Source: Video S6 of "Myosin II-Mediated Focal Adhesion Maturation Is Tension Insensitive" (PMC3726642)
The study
The authors film cultured U2OS human osteosarcoma cells on soft, fibronectin-coated polyacrylamide gels (2.8 kPa) containing fluorescent beads. They vary myosin II activity with the Rho-kinase inhibitor Y-27632 and measure focal adhesions, actin and the stress the cells exert on the gel.

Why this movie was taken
It tests the actin nucleator Dia1, known to play a role in forming radial stress fibers. The cell over-expresses constitutively active Dia1 (CA-Dia1) and is in 5 µM Y-27632, added 1 h before the experiment. Left panel: fluorescently tagged paxillin, a focal adhesion marker, in grey (probably the GFP version; the tag is not stated for this movie). Dia1 itself is not shown. Right panel: map of traction stress magnitude, calculated from bead displacements; blue is low, red is high, scale in Pa. Confocal imaging; clock in min:sec, 00:00 to 50:00, 51 frames, so about 1 min apart. Scale bar 20 µm.

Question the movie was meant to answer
How do focal adhesions and traction stress behave over time in a cell with active Dia1 and partly inhibited Rho-kinase?

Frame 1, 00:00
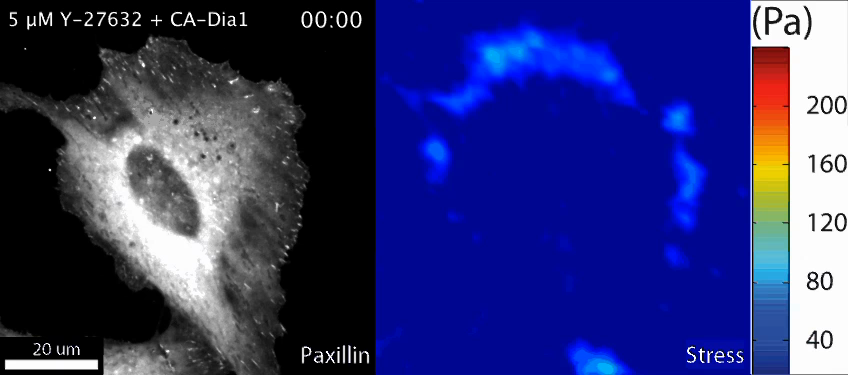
A U2OS cell grips its fibronectin-coated gel through focal adhesions, where integrins bind fibronectin outside and paxillin, among other proteins, helps link them to actin inside. Myosin II pulls on that actin, and the adhesions pass the pull to the gel. Rho-kinase normally sustains myosin II activity by promoting phosphorylation of its light chain, so 5 µM Y-27632 should leave contractility reduced but not abolished. Dia1 nucleates and elongates actin filaments, and in other U2OS work it helps lengthen radial (dorsal) stress fibers from adhesions (PMC4714978). Active Dia1 therefore tests whether restoring actin assembly changes adhesions and traction when myosin is weakened.

After an hour in inhibitor, the cell is still well spread and attached. Paxillin marks many small, short adhesions, mostly near the broad outer margin and often pointing inward, while a large pool remains diffuse in the thick cytoplasm around the nucleus. Traction is modest, mostly below about 100 Pa, and concentrated along the broad margin, in patches down one flank and at the tail. The tail touches a second, mostly hidden cell whose own adhesions crowd against it, and the tail's traction lies across that junction, so both cells may contribute to it. Almost none appears beneath the cell body. The residual myosin probably still pulls inward on peripheral adhesions; actin is not shown, and one frame cannot reveal whether these adhesions are stable or turning over.

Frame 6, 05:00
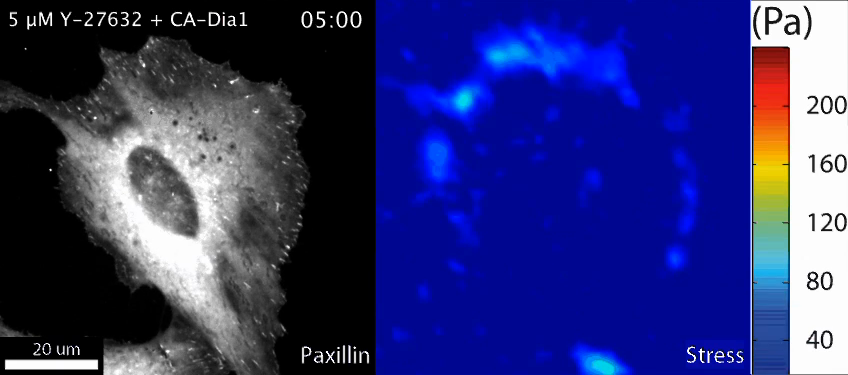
The cell redistributes its weak pull while its adhesions and outline stay nearly fixed. Traction rises step by step where the thin side process joins the cell body, reaching roughly 90–100 Pa, and from about 02:00 it weakens and breaks into smaller patches along the opposite flank. The broad margin keeps pulling throughout, and nowhere does stress climb toward the top of the scale.

Paxillin spots persist along the flank that lost traction, so the drop is not explained by adhesions visibly disassembling there. More likely, residual myosin is pulling less on actin linked to those sites and more near the process; uneven motor activity or small changes in actin connections could do this, but neither is shown. Paxillin marks an adhesion without reporting its load. Over five minutes active Dia1 has produced no obvious adhesion growth or strong contraction. The faint specks beneath the cell body come and go and are probably bead-tracking noise.

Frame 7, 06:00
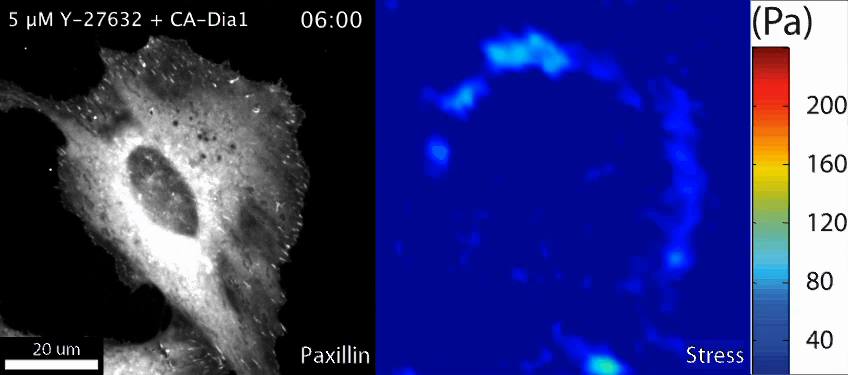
The flank that had lost traction pulls on the gel again: within a minute its scattered patches merge into a continuous band, still only about 40–60 Pa with a slightly stronger spot at its lower end. Stress meanwhile eases at the base of the side process, at the patch just below it, and along the part of the broad margin nearest the recovering flank. The paxillin spots on that flank look the same in number, length and position.

Recovery without visible new adhesions supports the earlier reading that these sites stayed attached and only their load fell. Residual myosin is probably varying its pull on actin already linked to them, and because a cell's forces on its gel must nearly balance, a shift at one edge should be felt at others. At such low stress, though, a small error in bead tracking or alignment could contribute, so one minute does not establish a lasting redistribution.

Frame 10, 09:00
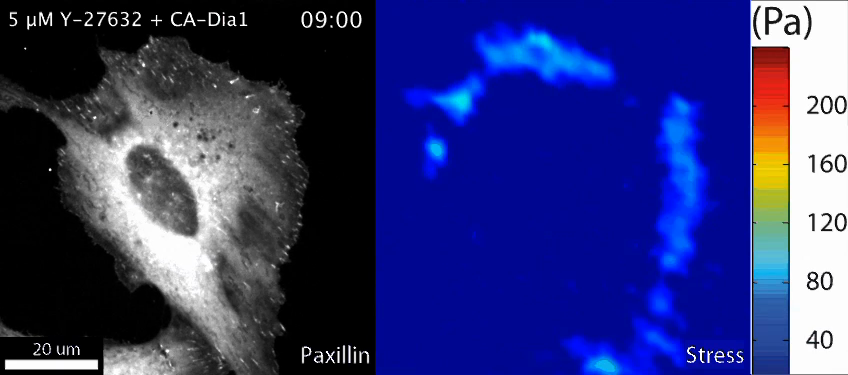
The cell now holds and strengthens its pull along the recovering flank, so the redistribution seen at 06:00 was more than a one-minute fluctuation. Traction there builds gradually, with the clearest step in the last minute, to roughly 60–80 Pa. It also spreads as separate patches toward the tail, while the strongest spot near the tail eases from about 100 to 80–90 Pa. The broad margin and the base of the side process stay loaded.

The flank's paxillin-marked adhesions do not visibly lengthen or multiply as their load rises, nor does the edge retract. Residual myosin is therefore probably pulling harder, or through better-connected actin, on adhesions already in place. Active Dia1 could help by supplying that actin, but without an actin image or a matched cell lacking it, this is a guess. The specks beneath the cell body nearly vanish by 09:00, so cleaner bead tracking may account for part of the last step.

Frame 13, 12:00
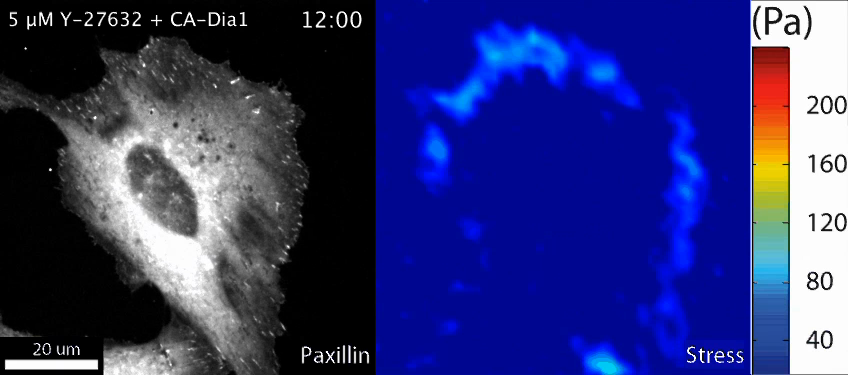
The cell keeps the flank under load but does not hold the stronger pull it reached at 09:00. Stress there falls within a minute, partly returns at 11:00, and by 12:00 is a thinner band, mostly about 40–60 Pa with a few stronger spots. The 09:00 note's strengthening was therefore short-lived; what lasts is the renewed attachment-borne load. Meanwhile the broad margin's traction reaches further around the corner toward the flank, and the base of the side process rises and falls without a trend.

Paxillin-marked adhesions stay much the same in number, length and position, so these swings probably reflect uneven residual myosin pull or changing actin connections rather than adhesion assembly or loss. Active Dia1 still produces no visible adhesion growth. Weak patches appear along the edge opposite the flank at 12:00, but similar ones lie outside the cell, so tracking noise is likely and the smallest changes should be discounted.

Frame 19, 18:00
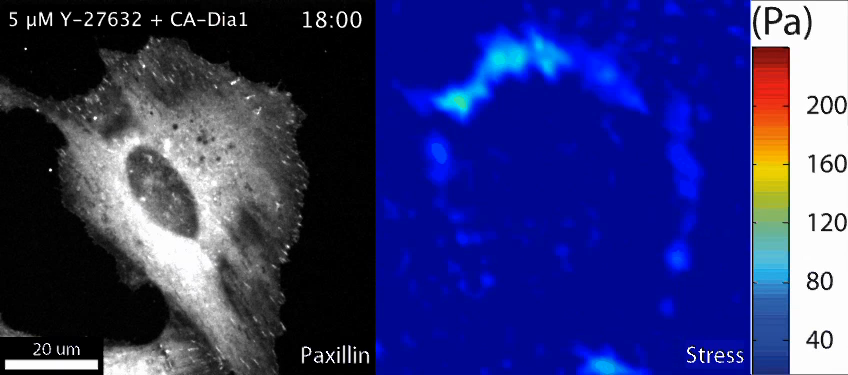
The cell begins to reinforce its grip at the base of the side process: from about 16:00 to 18:00 separate short adhesions there brighten and start to merge into a paxillin cluster several micrometres across. Traction at the same place reaches roughly 110-120 Pa, its highest so far, mainly in the last minute, and the neighbouring broad margin also strengthens. Paxillin recruitment and rising pull together would fit adhesion maturation, in which more actin-linked proteins gather where tension or actin assembly is greatest. Active Dia1 could favour this by supplying actin, but neither actin nor Dia1 is shown.

Meanwhile the flank slackens. Its traction first gathers into separate stronger spots around 14:00, then fades, and by 18:00 it is broken and mostly about 40-50 Pa, with little left toward the tail. One patch on the lower flank stays loaded throughout. Adhesions on the fading flank persist without obvious shortening or loss, so there the cell probably varies residual myosin pull or its actin connection. Specks outside the cell increase at 17:00-18:00, so the size of the final-minute traction peak needs confirmation; the paxillin change does not depend on bead tracking.

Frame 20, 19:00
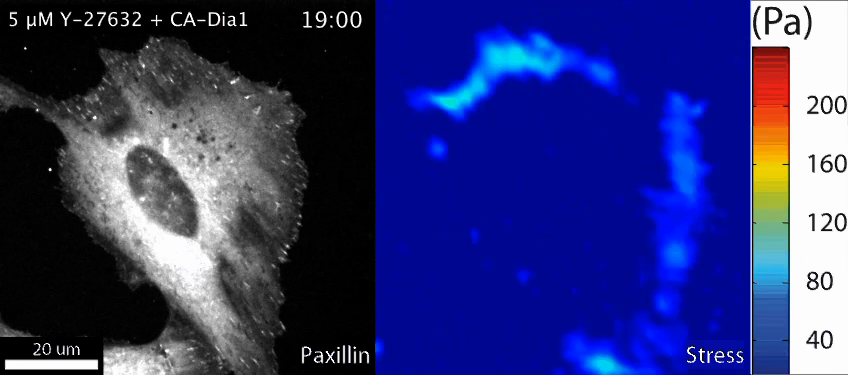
The cell reloads the flank abruptly, ending the decline seen up to 18:00. Within a minute the broken patches join into a nearly continuous band of about 40-70 Pa. It reaches toward the tail, where the loaded area also broadens. Meanwhile the base of the side process falls back to roughly 90-100 Pa, so its 18:00 peak was not sustained, and the patch below it and the margin corner nearest the flank ease too.

Paxillin-marked flank adhesions show no matching growth, new assembly or sliding, so residual myosin is probably pulling again through sites already attached, as at 06:00. The rise along the whole flank at once suggests a shared actin network more than independent changes at single adhesions, but actin is not shown. A small bead-alignment error could also raise one side while lowering the other, so the reloading needs to persist before it counts as a real shift in contraction.

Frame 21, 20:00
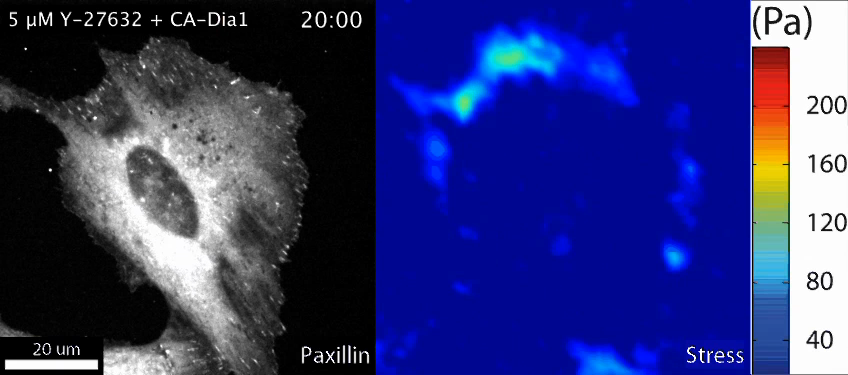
The cell strengthens its pull at the base of the side process and along the neighbouring broad margin, where traction climbs to roughly 120 Pa, while the flank band seen at 19:00 breaks up within a minute into faint patches of about 30-60 Pa and the tail eases. The paxillin cluster at the process base also brightens and fills in further, so this rise comes with visible adhesion assembly at the same place. Rising pull could be recruiting paxillin, or a better-built adhesion could be passing on more of the pull; timing alone cannot order them.

The reloading of the flank at 19:00 fails its persistence test, and my suggestion that a shared actin network drove it is weakened. Opposing pulls through one network should tend to rise and fall together, because forces must balance; here opposite sides trade places, as a small bead-alignment shift would produce. Parts of the cell lie out of view, so a real redistribution remains possible. Flank adhesions show no matching loss, so disassembly does not explain the flank's drop. The lower-flank patch, still near 80 Pa, is more trustworthy and probably marks a steadily loaded site.

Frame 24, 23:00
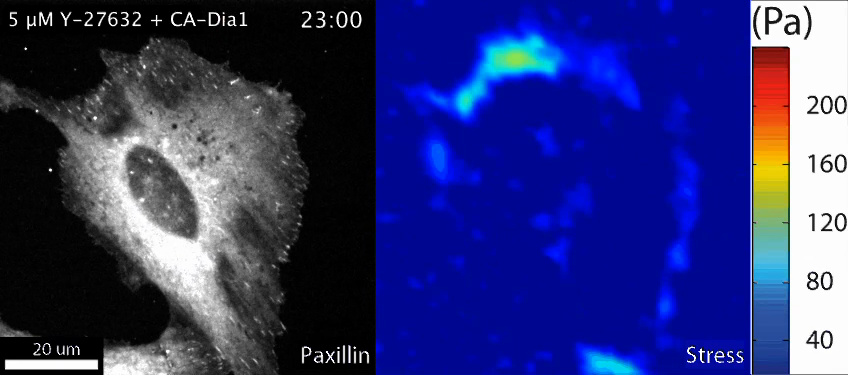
The cell keeps the stronger grip it acquired by 20:00 at the process base and broad margin. Combined load there holds over these three minutes, even as the base's peak eases to roughly 100-110 Pa and the main margin focus rises to about 125-135 Pa. The paxillin cluster at the process base stays bright and merged, so the added adhesion and the added pull persist together. This makes the alignment error suspected at 20:00 a poor explanation for the margin's gain.

The tail's peak also rises to about 90-100 Pa at 22:00, but its loaded area first shrinks and its overall load barely changes. Because the tail overlaps another cell, a long-axis tightening is not secure. The flank stays weakly loaded, and its lower patch drops from about 80 to 60 Pa as weak patches extend toward the tail, so calling it steadily loaded at 20:00 was too strong.

At 22:00-23:00 weak patches of about 50 Pa appear near the lower end of the nucleus. Specks multiply elsewhere too, so tracking noise is likely; adhesions hidden by diffuse paxillin are possible.

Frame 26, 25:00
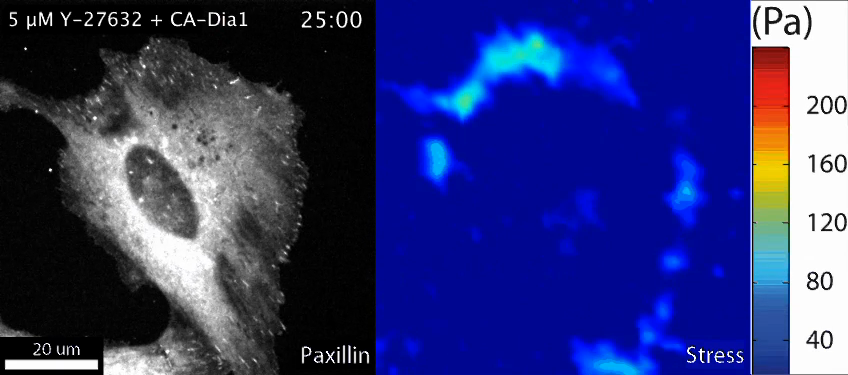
The cell now pulls harder across its width: the mid-flank and the patch below the side process, on opposite edges, strengthen together. Both build over two successive minutes, the flank focus from about 50 to 80 Pa and the opposite patch from about 60 to 90 Pa. This paired rise is what force balance predicts for actin under tension between the two edges, unlike the trading of sides at 18:00-20:00. Specks beneath the cell body also fade, so added tracking noise is an unlikely explanation.

The broad margin's peak eases to roughly 110-120 Pa while the process base edges up and the tail's loaded area widens, so the cell spreads its load rather than releasing it. Flank load gathers into separate spots where paxillin-marked adhesions show no clear growth or new assembly. Residual myosin is therefore probably pulling through a few better-connected sites there. At the process base, by contrast, the paxillin cluster formed by 20:00 is still bright under sustained load. The cell may thus raise traction both by loading existing adhesions and by keeping reinforced ones; whether active Dia1 supplies the actin remains unshown.

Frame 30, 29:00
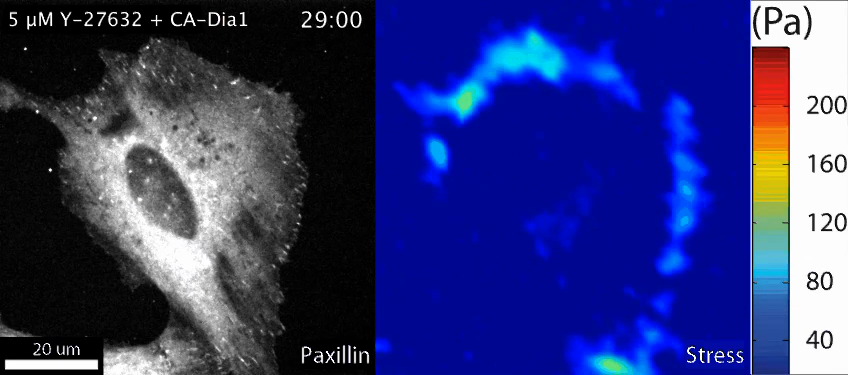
The cell first relaxes across its width, then pulls harder at several edges together. By 27:00 the flank focus and the patch below the side process have both weakened to about 65-70 Pa, so the paired rise at 25:00 was brief, although falling together still fits mechanical coupling. At 28:00 the flank reloads abruptly, and by 29:00 it is a nearly continuous band with foci of about 70-80 Pa. The tail and the base of the side process also climb to roughly 120-130 Pa and stay there, while the broad margin remains near 100-110 Pa.

Loading of separated edges without an obvious loss elsewhere, and without more specks beneath the cell body, suggests a real rise in overall tension more than the side-swapping at 18:00-20:00. Residual myosin probably tightens actin linking these edges, though actin is not shown, and the neighbouring cell may contribute at the tail. The paxillin cluster at the process base remains but dims slightly after 25:00, and one adhesion group on the lower flank looks modestly brighter; most other adhesions look unchanged. Existing attachments therefore appear able to carry most of the extra load. Two minutes is still too short to call it a sustained gain.

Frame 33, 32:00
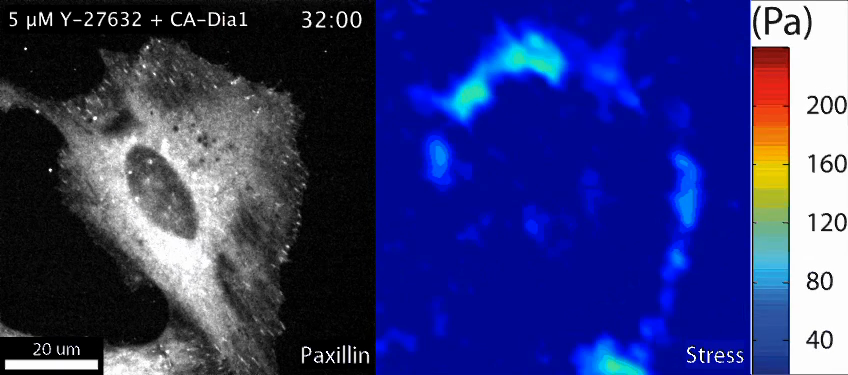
The cell narrows its grip on the flank but keeps most of the tension gained by 29:00. Traction fades stepwise over three minutes at the flank's upper end, next to the broad margin, leaving almost nothing there by 32:00, while mid-flank foci merge into one patch of about 65-75 Pa. A lower-flank focus flares to about 90 Pa at 30:00, then eases to about 70 Pa. The tail dips to about 95 Pa at 31:00 and partly recovers to about 115 Pa. The process base peaks near 130 Pa at 31:00 before falling to about 110 Pa, and the patch below it rises and returns. The broad margin holds near 110 Pa, so the loss is confined mainly to the upper flank.

Paxillin-marked adhesions remain along the unloaded upper flank without clear shortening or loss, so they probably lost pull from residual myosin, or its actin connection, rather than their attachment. The merged paxillin cluster at the process base also persists, so active Dia1 coincides with lasting reinforcement at one heavily loaded site, not with steady tension everywhere. Specks beneath the cell body increase at 32:00, so the stepwise upper-flank decline is more secure than final-minute changes.

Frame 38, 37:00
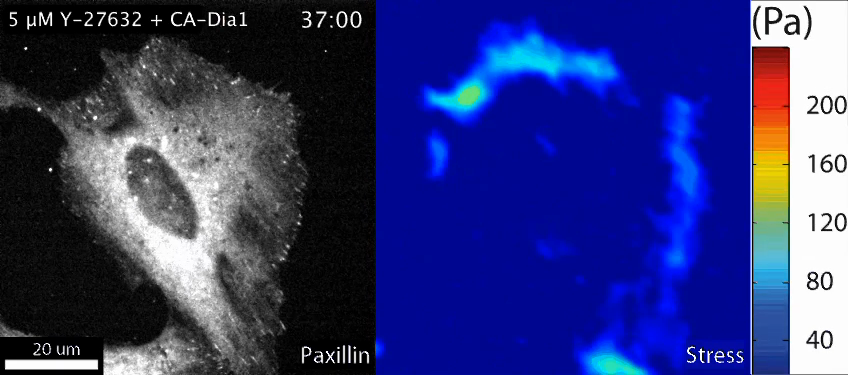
The cell re-engages the upper flank it had unloaded by 32:00, spreading its pull along the edge rather than simply strengthening it. Traction there returns from 35:00 and lasts through 37:00, forming a nearly continuous band of about 40-65 Pa as the mid-flank focus flattens. The margin corner nearest the flank also strengthens, mainly after 35:00, and joins the main margin band, whose own peak eases to roughly 90-100 Pa. At the base of the side process, stress concentrates into a small focus of about 130 Pa, while the patch below narrows. The tail dips at 35:00, then recovers to about 100 Pa.

Paxillin-marked adhesions on the reloaded flank show no clear growth or new assembly, supporting the 32:00 view that they lost load but not attachment. Residual myosin is probably sharing tension among more existing sites through shifting actin connections, though actin is unseen. The strongest focus still sits on the enlarged paxillin cluster at the process base, so adhesion reinforcement and high load continue to coincide there. Few specks remain beneath the cell at 37:00, so scattered tracking noise is an unlikely cause of the flank's return.

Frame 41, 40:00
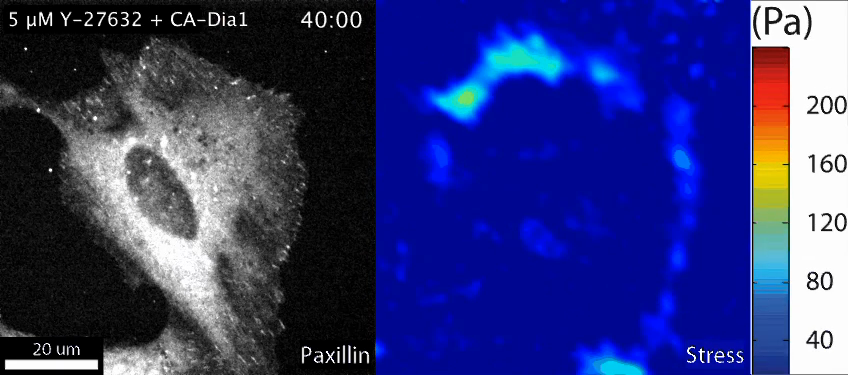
The cell holds the re-engaged flank under load until 39:00, so the spreading described at 37:00 lasted about four minutes. It then appears to let most of that pull go within one minute. Flank traction dips slightly at 38:00, broadens and reaches toward the tail at 39:00, mostly at about 50-75 Pa, then thins by 40:00 to a chain of weak patches with one mid-flank focus near 70 Pa. The tail eases with it, from about 110 to 90 Pa.

The patch below the side process does the opposite, shrinking at 39:00 and widening at 40:00 as the process base and margin corner strengthen slightly. Such trading of sides recalls 18:00-20:00. Specks outside the cell are numerous at both 39:00 and 40:00, so the broad flank load at 39:00 could be exaggerated as much as the release that follows. The persisting mid-flank focus is more secure and probably marks adhesions still well connected to contractile actin. Flank paxillin shows no matching loss or growth, so visible disassembly does not explain the drop.

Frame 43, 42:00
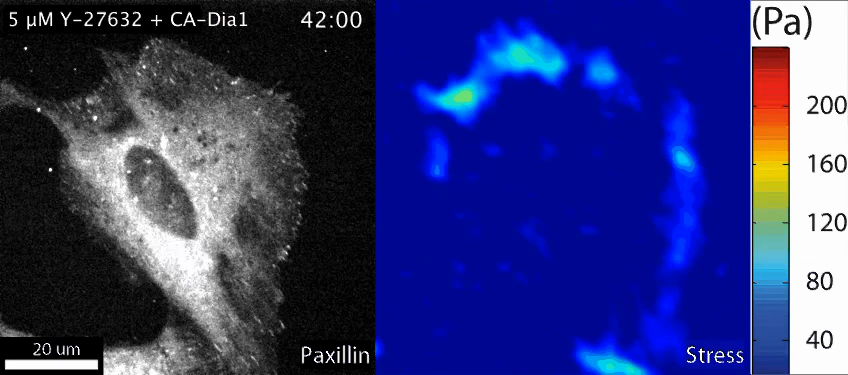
The cell is pulling along the whole flank again, so the sudden release at 40:00 did not last. By 41:00 the weak patches have merged into a nearly continuous band of about 40-65 Pa, which holds and widens on the lower flank at 42:00 while specks outside the cell clear. The patch below the side process barely gives anything up: it strengthens at 41:00 and only narrows slightly at 42:00. A simple alignment shift should have reversed both sides, so it explains the dip at 40:00 only in part.

The mid-flank focus is more convincing: it stays in place through the dip and strengthens from about 70 to 85-90 Pa, supporting the view that adhesions there remain well connected to contractile actin. The process base stays near 120-130 Pa, and the tail's loaded area extends slightly. Flank adhesions show no matching growth or new assembly, so residual myosin is probably still pulling through existing attachments along that edge. At the process base the paxillin cluster remains enlarged beneath the strongest pull.

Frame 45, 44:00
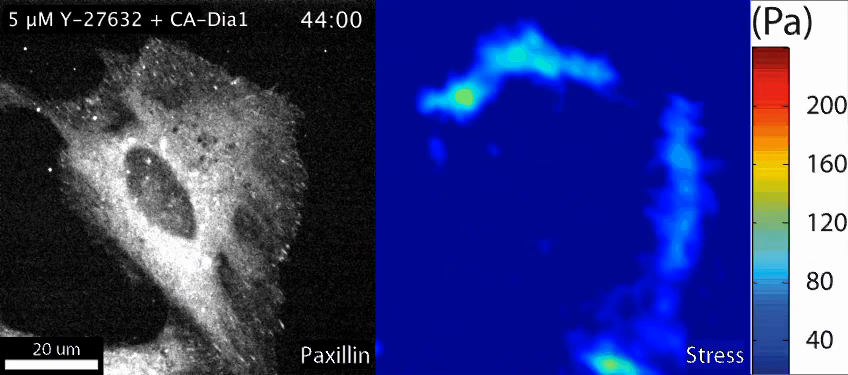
The cell keeps the flank engaged and now shares the pull more evenly along it. Over two minutes the band fills in and broadens to about 60-75 Pa on its middle and lower parts, with weak load spreading toward the tail. The mid-flank focus eases from about 85-90 to 75-80 Pa, so the strengthening noted there at 42:00 was brief. The margin corner joins the main margin band by 43:00, and the tail rises to roughly 120 Pa in the last minute.

Specks beneath the cell body fade as this happens, so scattered tracking noise is an unlikely cause. The patch below the side process nearly disappears, however, and a small alignment error could still exaggerate the flank's gain, although the process base holds near 120-130 Pa. Paxillin-marked adhesions show no clear growth or new assembly, so residual myosin is probably spreading tension over more existing sites through actin not shown here.

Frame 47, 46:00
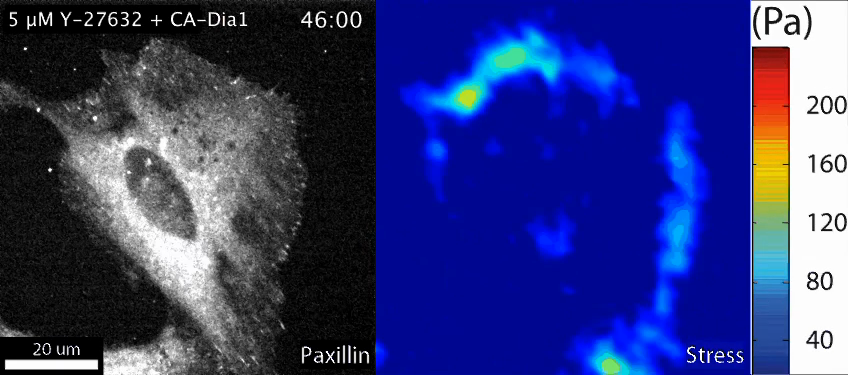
The cell raises tension at several edges together and gathers it into fewer sites, so the even sharing along the flank at 44:00 was brief. The base of the side process climbs to roughly 140-150 Pa, the highest stress so far, and the broad margin's peak reaches about 120-130 Pa at 45:00. The flank holds at 45:00, then narrows by 46:00 as its strongest pull shifts from the mid-flank to a lower focus near 80-85 Pa. The tail stays near 120-130 Pa.

Opposite edges loading together by 45:00 fits residual myosin tightening shared actin better than an alignment shift, though the patch below the process widens as the flank narrows, so some error may remain. A weak patch of about 50 Pa also grows over two minutes near the lower end of the nucleus, where similar ones have come and gone since 22:00. Return to one place argues against purely random noise; hidden adhesions or a local tracking fault could explain it. Paxillin does not visibly change in these two minutes. The new peak nevertheless sits on the cluster that enlarged at the process base between 16:00 and 20:00, so it is carried by reinforced adhesions rather than by wholly unchanged ones.

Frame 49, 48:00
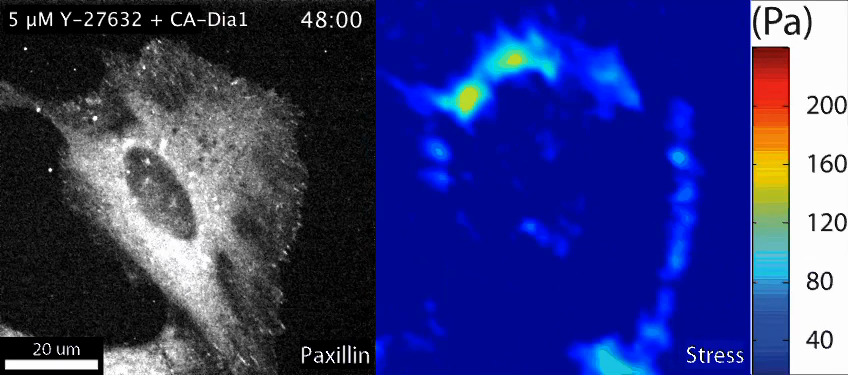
The cell concentrates its pull at the side process and broad margin while the flank and tail slacken. The base of the side process reaches about 150-155 Pa by 47:00 and stays near that, so the peak at 46:00 was not a single-frame excursion; the main margin focus follows, reaching roughly 140 Pa at 48:00. The tail falls to about 90-100 Pa over two minutes. The flank still holds a focus near 90 Pa at 47:00, then thins into a chain of about 40-75 Pa.

Residual myosin is probably pulling harder through the enlarged paxillin cluster near the process, which remains bright relative to the surrounding thin cell sheet. It does not grow clearly in these two minutes, so the newest rise probably adds load to adhesions already reinforced. The flank loses load without visible adhesion loss; there load and paxillin are still uncoupled at this resolution. Its sudden thinning is less certain, because the patch below the process gains load as it happens, as in earlier side swaps. The patch beneath the nucleus narrows and then splits, yet stays in place and strengthens to about 60 Pa, so neither noise nor hidden adhesions can be excluded.

